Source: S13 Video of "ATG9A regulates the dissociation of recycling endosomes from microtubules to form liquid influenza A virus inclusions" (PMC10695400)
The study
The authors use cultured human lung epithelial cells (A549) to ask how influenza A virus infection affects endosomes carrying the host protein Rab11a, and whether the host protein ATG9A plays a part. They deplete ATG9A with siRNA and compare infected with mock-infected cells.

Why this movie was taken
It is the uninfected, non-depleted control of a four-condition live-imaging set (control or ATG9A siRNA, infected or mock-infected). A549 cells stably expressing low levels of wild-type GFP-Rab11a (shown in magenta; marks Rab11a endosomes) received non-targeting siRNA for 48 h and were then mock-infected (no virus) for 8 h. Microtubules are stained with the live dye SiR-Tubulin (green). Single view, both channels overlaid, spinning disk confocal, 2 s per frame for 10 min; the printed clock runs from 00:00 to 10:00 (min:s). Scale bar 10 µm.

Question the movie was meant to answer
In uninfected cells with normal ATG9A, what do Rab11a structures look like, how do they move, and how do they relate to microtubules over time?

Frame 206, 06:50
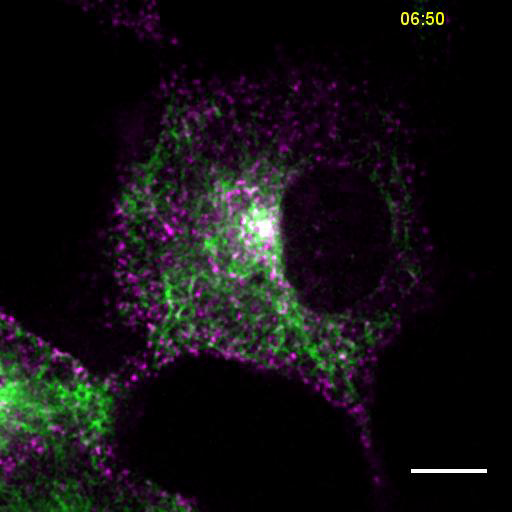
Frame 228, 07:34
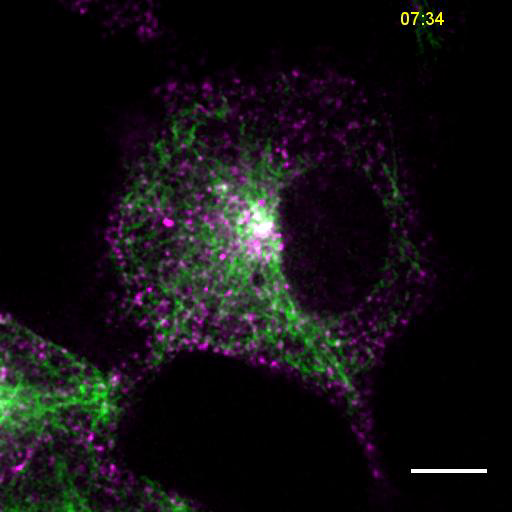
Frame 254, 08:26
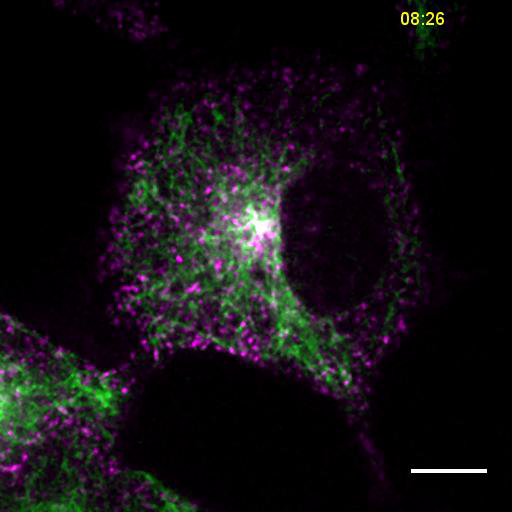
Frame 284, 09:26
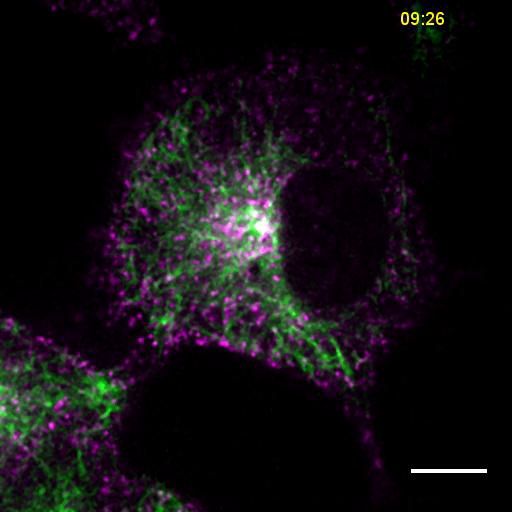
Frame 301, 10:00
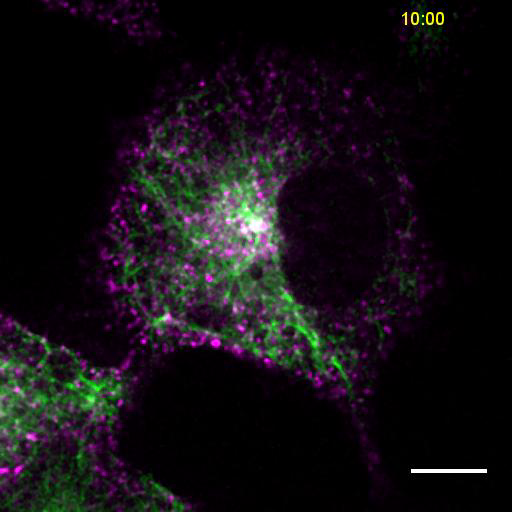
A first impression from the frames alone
A stationary focus positive for both markers persists at the retracting edge. From about 08:34 to 10:00 a compact spot with both SiR-Tubulin and Rab11a signal stays near the same corner in the sampled frames (08:50, 09:08, 09:24, 09:42, 10:00), while Rab11a groupings along the edge come and go. At 10:00 it lies at the end of the filament running just inside the edge. A dual-positive streak occupied nearly the same area at 03:24-03:38. This differs from the notes' picture of purely short-lived gatherings. A cortical microtubule capture site, possibly at an adhesion, could hold carriers for local recycling or adhesion turnover; this is inference.

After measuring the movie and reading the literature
Microtubule knot near cell edge, endosomes passing through
In one uninfected lung cell, microtubules meet in a small knot near a cell corner for over a minute, and the recycling endosomes there are plentiful but shift from frame to frame as they do elsewhere, so nothing shows that they are held there.

Tests first. Whether this is an adhesion, captures microtubules or releases cargo cannot be tested in this movie. The one recruitment test that can be run came out against: at 39 peripheral tubulin foci in this cell, Rab11a is no higher than at points equally far from the edge (p=0.30), although a cruder test had suggested it was (p=0.014).

What is seen is a microtubule knot at one site in one cell. From about 08:24 tubulin gathers at x~162, y~320, rising in contrast from 29 to 68, and stays above its surroundings in 48 of 48 frames. That is not rare: 16 of 39 foci do so. Frame by frame it is bars and forks that rearrange, which I read as several filaments converging.

Rab11a is plentiful there: higher than at any of 33 other tubulin-rich peripheral points. It is above its ring in 90% of frames, not all; my earlier 48 of 48 came from a shifted disc and a ring that left out the Rab11a-rich edge. The brightest Rab11a spot jumps about 0.8 µm per frame, pattern persistence is ordinary (77th and 67th percentile of 39 foci), and the measure does register a more persistent pericentrosomal pattern. The Rab11a maximum sits 0.8 µm beside tubulin's with channels registered. Several spots passing through, the reader's own refutation, is favoured but not proved at 2 s. Crosstalk is unlikely to be the cause: tubulin peaks without Rab11a occur.

The edge had almost stopped and lies about 3.5 µm away, so persistence at a retracting edge is barely tested. The 03:24 streak was close by, but the site faded in between.

Other movies, one cell each, give no clean pattern. Rab11a excess at tubulin foci survives edge matching in both ATG9A-depleted cells (99 and 138 foci) but not in the infected control (70 foci); yet that control has 6 of 70 foci with both markers above the ring throughout, and the main movie has none.

The paper reports fast, short-lived Rab11a movements in mock cells; its inset is elsewhere in this cell. Figs 6, S3, S6, S7 and the three response files, searched by keyword, do not report the knot. Nearest known: capture complexes near adhesions at retracting edges, with Rab6A carriers fusing at LL5β sites (PMC5399970).

Verdict: a real microtubule knot, ordinary Rab11a traffic around it, cause unknown, low interest. Next: paxillin, LL5β or CLASP with Rab11a and a volume marker, in TIRF at several frames per second.

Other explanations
1. Adhesion-linked cortical capture site holding carriers for local recycling (first reader): about 10%. For: stable knot near a corner; capture complexes near adhesions at retracting edges are known (PMC5399970). Against: 3.5 µm inside the edge, several filaments, Rab11a persistence ordinary, edge nearly still. Adhesion, CLASP/LL5β and fusion untested.
2. Local thickness or crowding at the contracting corner: about 15%. For: edge-matched test removes the general Rab11a excess; single plane, no inert marker. Against as sole cause: tubulin 2.8x but Rab11a 1.47x, peaks 0.8 µm apart, sharpness stable.
3. Crosstalk or codec mixing: about 3%. Against: frame 267 tubulin 255 with Rab11a 70, frame 284 255 with 70; the lower-right bundle has tubulin 95-134 with Rab11a 44-82. For a minor part: same-frame pixel correlation of 0.12-0.19 elsewhere vanishes when frames are shifted, which mixing or true association could both give.
4. One parked dual-positive organelle: about 2%; against, checks.

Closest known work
Nearest, opened by passages: PMC5399970 (review). Same: microtubules captured near adhesions, including LL5β-dependent CLASP accumulation at retracting edges, with Rab6A carriers immobilising and fusing there. Differs: Rab6 not Rab11a, adhesions identified, fusion shown. It says how endosome trafficking connects to these complexes deserves investigation. What is left as new here: only a single Rab11a-rich tubulin knot, without adhesion or fusion evidence.
PMC6605799 (opened by passages): RAB6-dependent secretion hotspots beside focal adhesions; RAB11 not on the post-Golgi vesicles.
PMC4995097 (opened by passages): talin-KANK1 recruits capture complexes to adhesions; no Rab11 hit.
PMC9081326 (review, opened by passages): Rab11a linked to KIF13A and other motors; no stable edge knot in the passages read.
PMC7873188 (abstract only): vesicles pause at microtubule ends in axons.
PMC4571095 (abstract only): Rab11 and exocyst tether recycling vesicles at the membrane.

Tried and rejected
Shift-null recruitment test in the main movie (p=0.014): rejected after edge-distance matching (p=0.30). Claim that Rab11a is above its ring in every frame: rejected; it depended on disc centre and clipped ring (a check against). Claim of absence in S11: rejected, criterion-dependent. Joint presence in 92% of frames, 99.7th percentile: not used for residence, since the 11-px window nearly always holds a Rab11a spot. Foci counts in a check include scale bar and clock: not used. Single Rab11a spots were not linked at 2 s.

